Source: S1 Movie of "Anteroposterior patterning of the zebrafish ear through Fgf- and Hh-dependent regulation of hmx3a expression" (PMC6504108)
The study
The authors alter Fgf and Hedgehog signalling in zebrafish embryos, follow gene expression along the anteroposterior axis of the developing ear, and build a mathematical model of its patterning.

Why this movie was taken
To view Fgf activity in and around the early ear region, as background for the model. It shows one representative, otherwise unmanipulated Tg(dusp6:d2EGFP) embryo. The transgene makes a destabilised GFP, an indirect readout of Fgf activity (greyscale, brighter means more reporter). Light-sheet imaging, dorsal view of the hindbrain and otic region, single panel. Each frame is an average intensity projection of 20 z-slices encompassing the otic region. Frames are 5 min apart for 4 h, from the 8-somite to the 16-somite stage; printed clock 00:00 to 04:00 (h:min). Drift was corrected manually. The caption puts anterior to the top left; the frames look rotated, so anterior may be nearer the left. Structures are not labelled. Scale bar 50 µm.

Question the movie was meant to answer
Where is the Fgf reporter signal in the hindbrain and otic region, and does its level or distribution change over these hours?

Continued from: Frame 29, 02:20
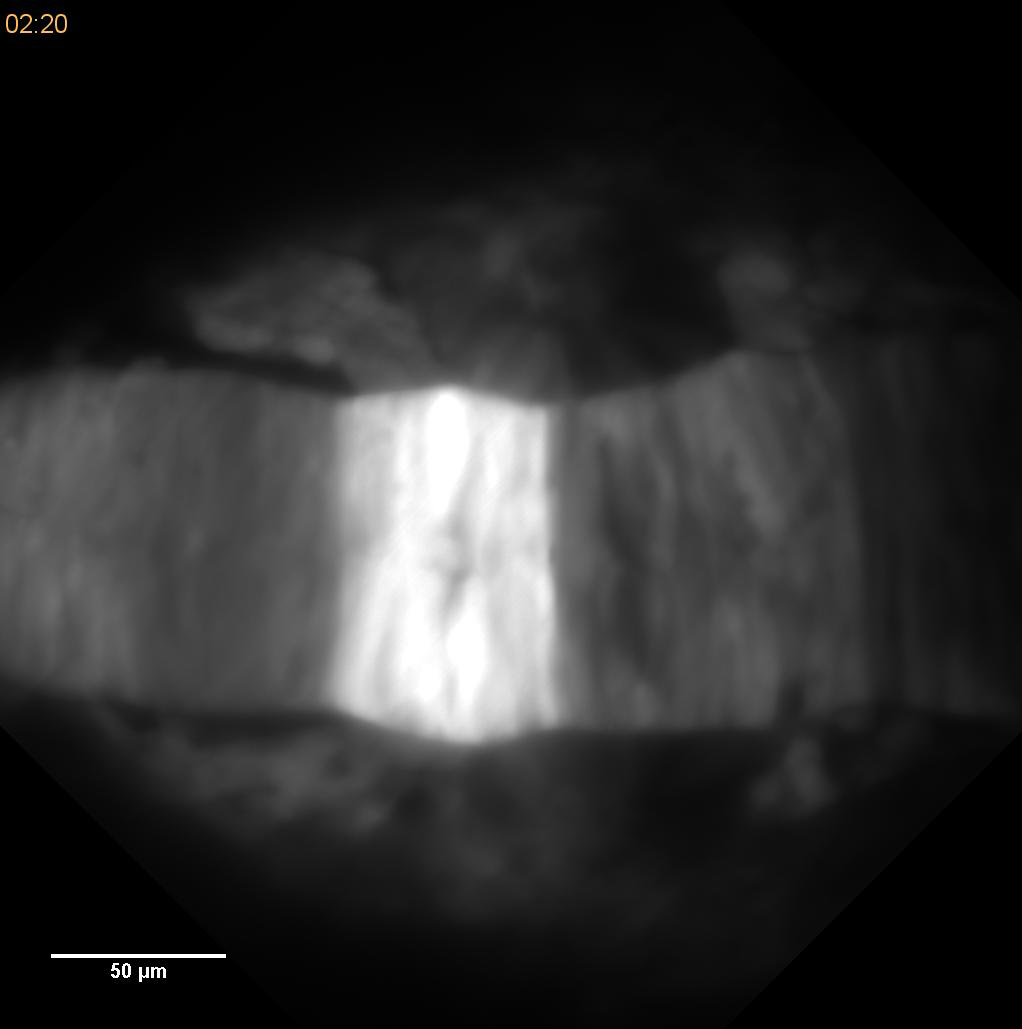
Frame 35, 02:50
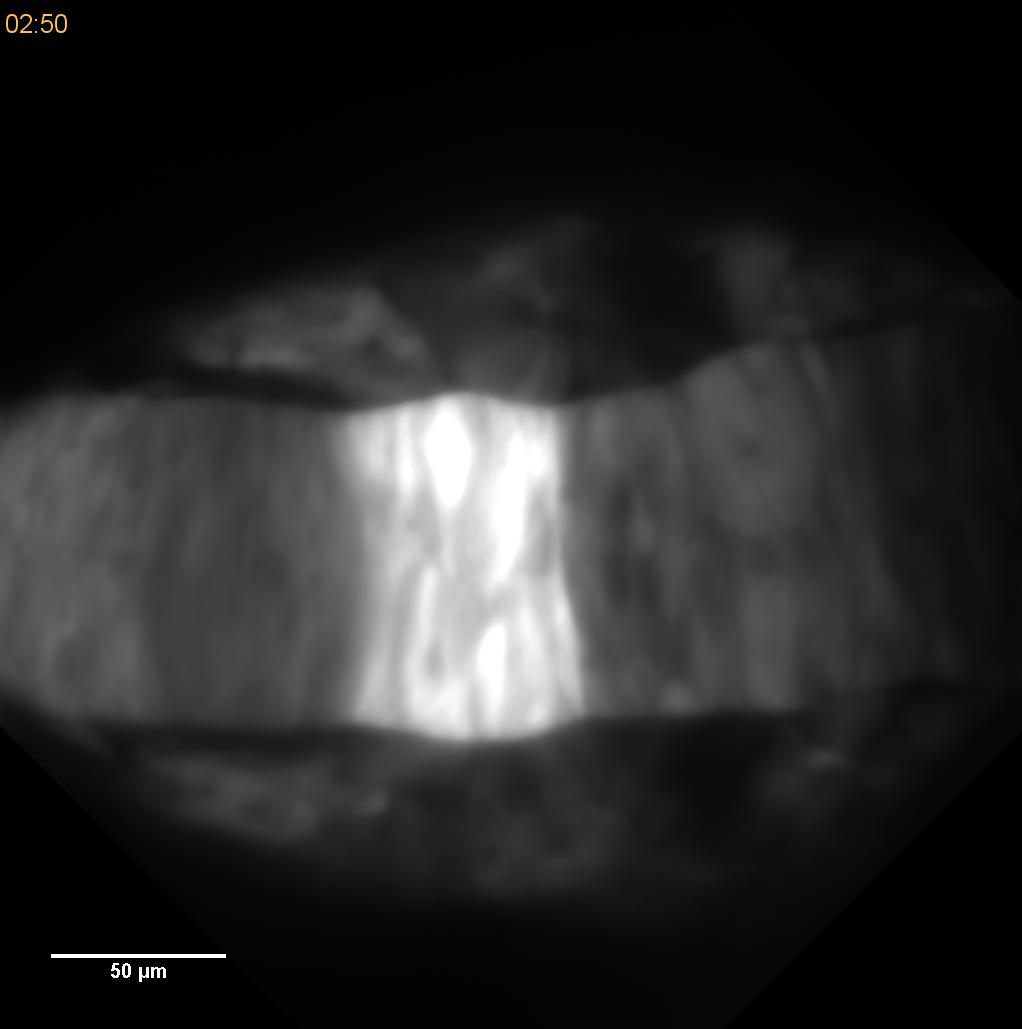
Cells within r4 now differ more visibly in their Fgf-reporter levels, while the domain as a whole stays high, only a few per cent below its peak. Grey streaks widen between the brightest cells, so individual elongated neuroepithelial cells stand out. This could reflect unequal d2EGFP production and decay, or less overlap through the depth averaged. One intensely positive cell body, or tight cluster, stays near r4's lateral surface throughout, tapering toward the midline and broadening slightly, as a cell with its body held basally would.

At the midline, the cleft becomes a rounded dim patch by 02:35, shrinks to a spot by 02:45, then gives way to streaks. A transient rounded, reporter-poor cell is again plausible. At 02:50, though, several streaks from one side end abruptly at the midline in r4's anterior half, so a midline may still be forming there.

Cells of the anterior domain hold their level while r3 fades, so the two meet at a clearer edge, which emerges by 02:35-02:40. Presumptive r5-r6 signal slips slightly; its blurrier posterior limit and r4's softer anterior edge at 02:50 may reflect a shift in sampled tissue. The presumptive otic region still shows no clear rise, and tissue beside r4 dims a little further.

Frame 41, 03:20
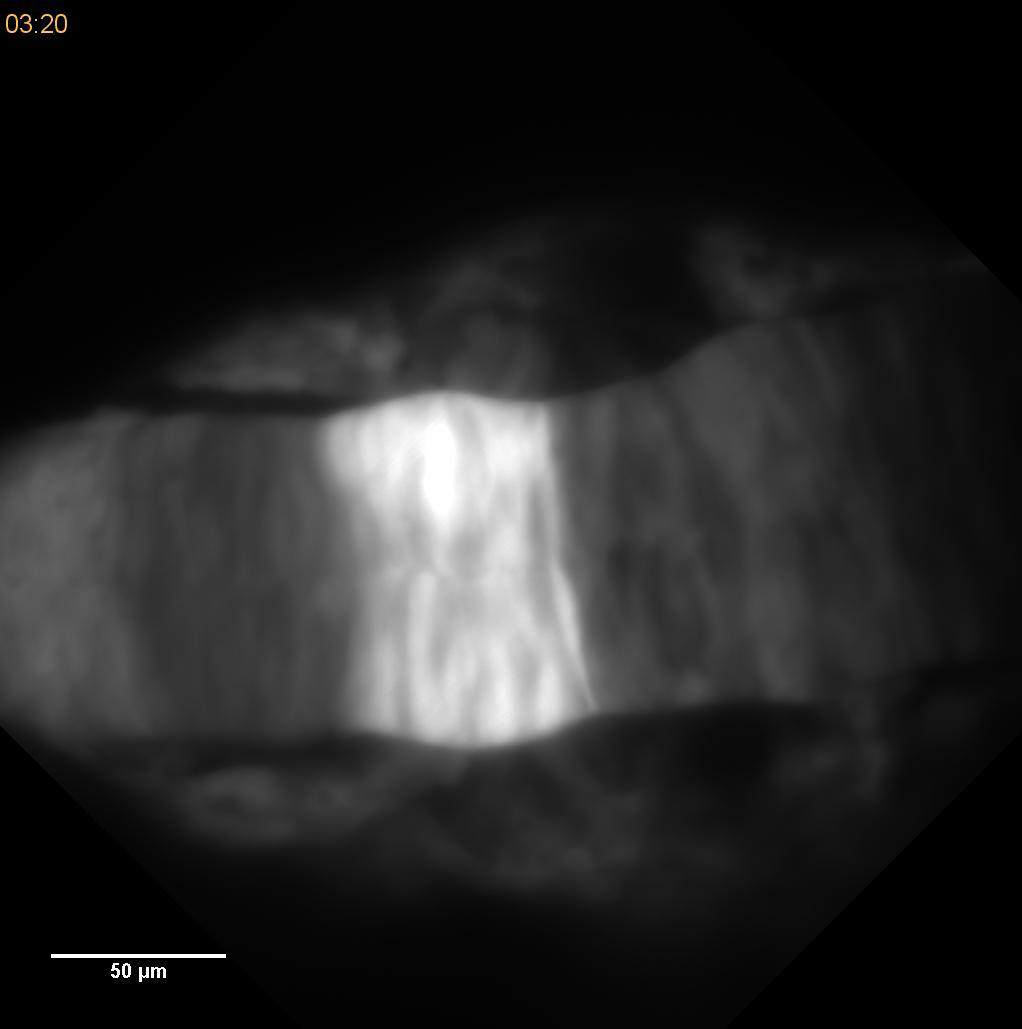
The Fgf response in r4 stays high, but its cells are evening out and easing from their peak. Saturated bodies nearer r4's posterior edge and on the opposite side fade to bright grey, mostly by 03:05, while the lateral cell body or tight cluster stays saturated. The segment loses about 7% and presumptive r3, r5 and r6 about 10-15% each, while the anterior domain holds nearly level. d2EGFP loss outpacing production would explain this, and in other zebrafish embryos r4's fgf3 is shut down between 14 and 24 hpf (PMC10508701). Dilution by growth, bleaching or altered depth could add to a fall shared by so many cells, though the steady anterior domain argues against a purely uniform cause.

Streaks from the two sides now end along a faint transverse seam, clearer by 03:05 and most visible toward r4's anterior side. This strengthens my forming-midline reading: neuroepithelial cells may be aligning their inner ends there as the keel becomes a rod. At the posterior border, a slender positive cell or process becomes distinct on one side by 03:00 and persists, beside a weaker strip, showing that sharp neighbour-to-neighbour differences remain.

Lateral cells ahead of the ear region flatten into a longer band on one side, compatible with migrating crest or a forming ganglion, while presumptive otic tissue dims slightly.

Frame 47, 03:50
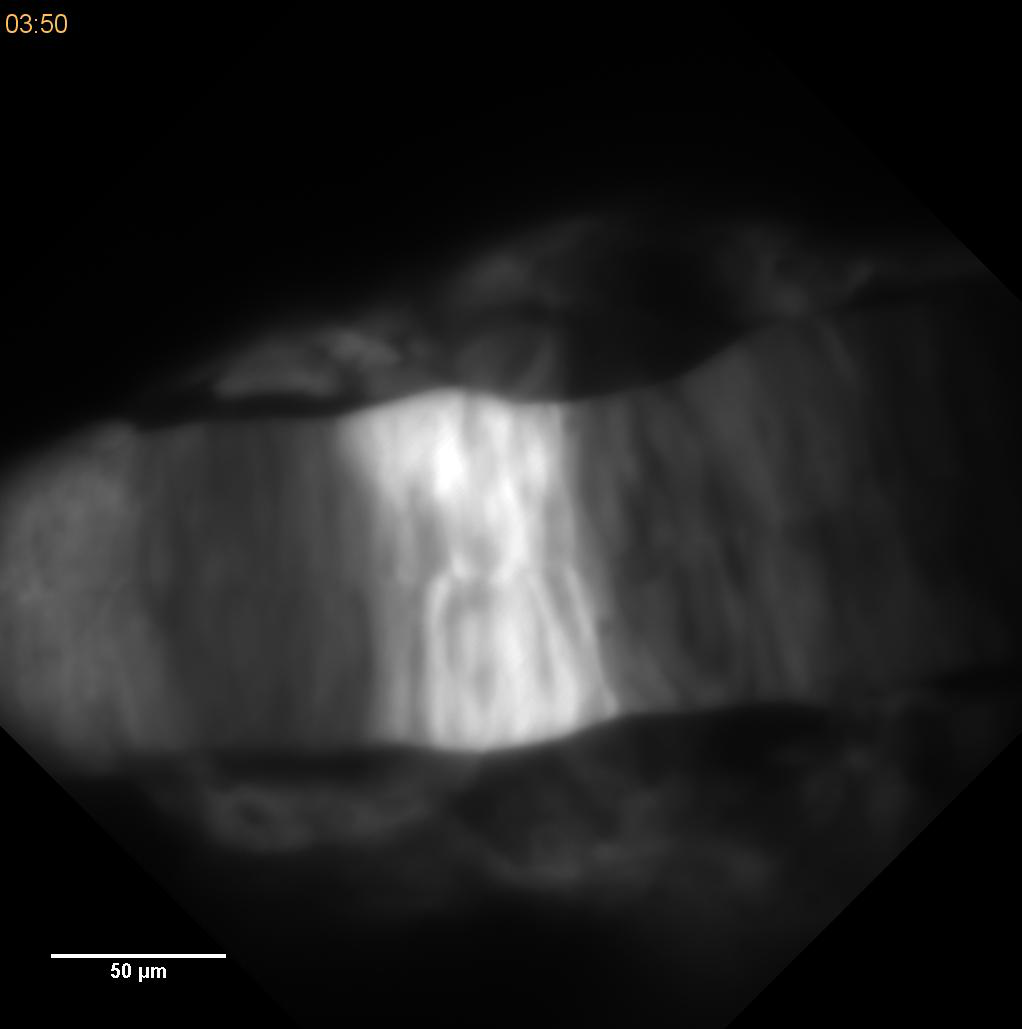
The Fgf response in r4 is easing unevenly: cells along the segment's margins lose reporter while its core stays high. The saturated lateral cell body shrinks gradually, and a strip at the anterior margin, mainly on the opposite side, drops to mid-grey, leaving a stepped border. The posterior margin greys too, though the slender positive process there persists. Because this builds over 30 min, d2EGFP decay outpacing production in cells receiving less Fgf is plausible, but thinner overlap through depth could contribute.

From 03:35-03:40, a bright streak on one side bends at the midline into an arch around a dimmer core, and streaks from the two sides meet end to end. The seam is clearer and has persisted, strengthening the forming-midline reading; no division is resolved.

Presumptive r3 and r5-r6 each fade by another tenth or so, while the anterior domain holds, so r3 stands out as a deeper trough between two positive domains. Laterally, curved outlines sharpen beside r4-r5, around darker tissue. This partly restores my otic placode reading, but their reporter remains weak and nearly level.

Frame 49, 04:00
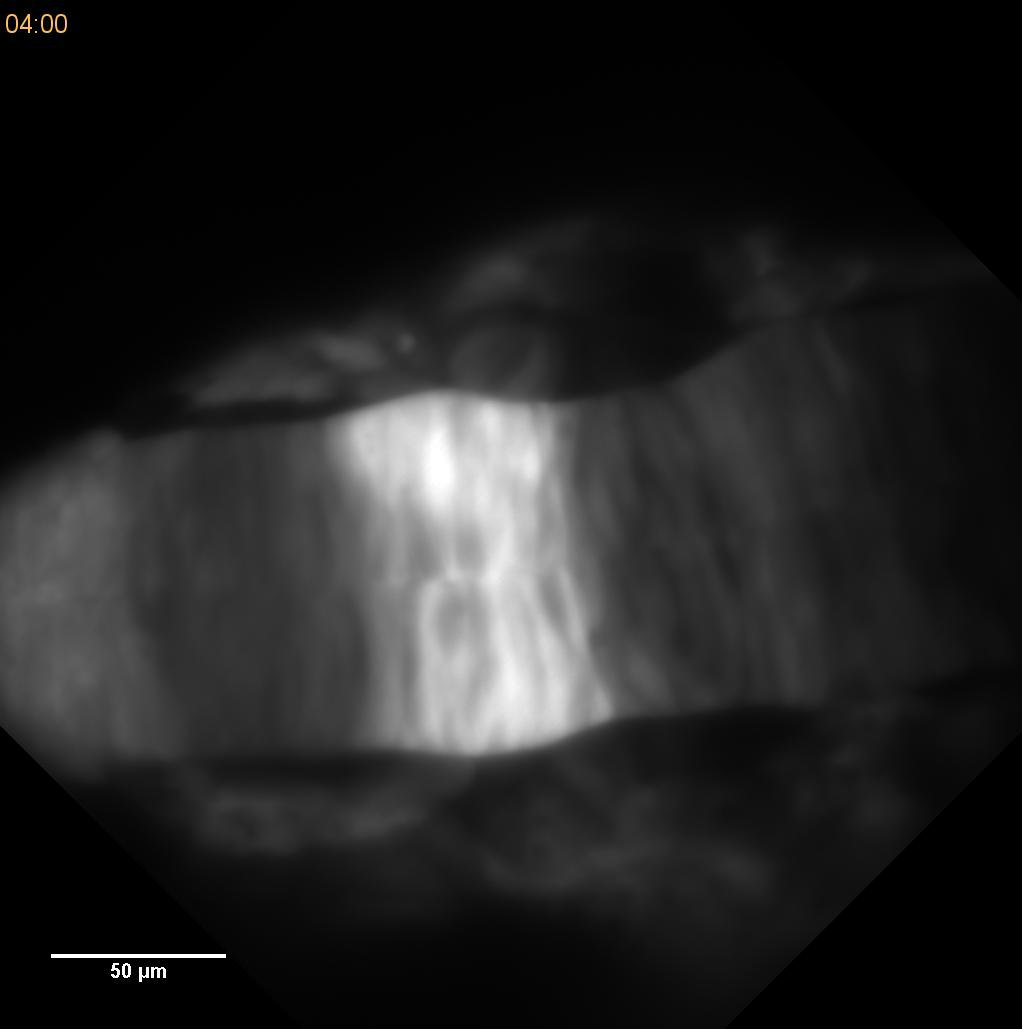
The Fgf response ends the movie still centred on r4, with little net change in these 10 min. The lateral saturated cell body, or tight cluster, holds its signal rather than shrinking further, so the easing I described at 03:50 is not uniform or continuous.

At r4's midline, a small round dim spot appears at 03:55 beside the seam, then lengthens and softens by 04:00. Across the seam, the arch's dim core becomes a clearer oval, about 10 µm wide. Both could be reporter-poor cells or cell bodies lying near the inner surface. The seam itself persists, supporting midline formation, but no division or lumen is resolved.

Over the 4 h, r4 accumulated reporter, held a plateau and then eased back to about its starting level as displayed. Presumptive r3 fell to little more than a third of its first level, and r5 to about half, earlier than r6. Beside r4-r6, the probable otic region shows weak signal toward its r4 end and rim and a darker interior; tissue beside r4 ends at about half its early peak. Weak d2EGFP does not exclude Fgf signalling there, since this projection may understate thin layers.

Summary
Fgf signals through Ras-ERK to switch on dusp6, so d2EGFP marks cells with a recent Fgf response. The neural keel already has segmental responses at 00:00: one peak, probably r4, a strong anterior domain and weaker signal through presumptive r5-r6. r4 cells gain reporter to about 01:50, when a sixth of the segment is clipped by the display, and its edges sharpen while it lengthens from about 51 to 60 µm and the keel narrows. They stay near that level to about 02:50, then ease unevenly back to about the starting level, while r4 remains the peak. The weak stretch ahead, probably r3 by its length, fades throughout to a trough, fitting d2EGFP decay (half-life 2 h, PMC1904198) under weaker Fgf input. r5 fades from about 00:45 to half its level; r6 falls mainly after 02:45. The anterior domain dims to 02:20, then holds. Neuroepithelial cells rearrange throughout, and a midline seam emerges in r4 from about 02:50-03:05. Probable otic tissue beside r4-r6 stays weakly positive and dims after an early, slight rise.

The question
The movie answers this clearly for the hindbrain and partly for the ear. The reporter is strongest in presumptive r4, with an anterior hindbrain domain, a developing r3 trough and weaker r5-r6 signal. r4 rises between 00:00 and 01:50, holds to about 02:50 and eases by 04:00. Its contrast grows anyway, because r3 and r5 fall further: r4 is about twice r5 at the start and nearly four times at the end. Tissue beside r4, including probable otic ectoderm, is much dimmer; it peaks near 00:30 and falls to about half by 04:00, with signal mainly beside r4 and at the placode's rim. This r4-end bias would fit Fgf's anterior otic role. Several regions dim together late, so growth, bleaching or depth may contribute, though the steady anterior domain argues against a uniform loss. Unlabelled structures, averaging through depth, display saturation, reporter lag and a single embryo prevent a firm otic conclusion.

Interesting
1. r4 cells differ from cells just outside their borders by an abrupt step, steeper on the posterior side. Secreted Fgf might act over short range, or r4 cells might be more competent to respond. The step is clear and its cause unknown. Imaging phospho-ERK with rhombomere markers, then grafting r4 cells into r3 or r5, would test this.

2. r4 eases from about 02:50, some 16 hpf, while r3 and r5 faded earlier. In zebrafish, fgf3 in r4 is shut down between 14 and 24 hpf (PMC10508701), so loss of ligand could explain it; shared dimming could too. I am moderately sure of the order. Imaging fgf3 and a live ERK sensor, with a steady reference fluorophore, would separate these.

3. r4 cells from both sides come to meet at a midline seam, after an oval body at 01:20 and a two-lobed one at 01:25. The keel may be establishing its inner surface, perhaps with midline divisions; in other zebrafish embryos the junction protein ZO-1 lies at the hindbrain midline by 16.5 hpf (PMC3623869), close to this time. I am fairly sure of the seam, unsure of division. Pard3-GFP and a histone label in single slices would test both.

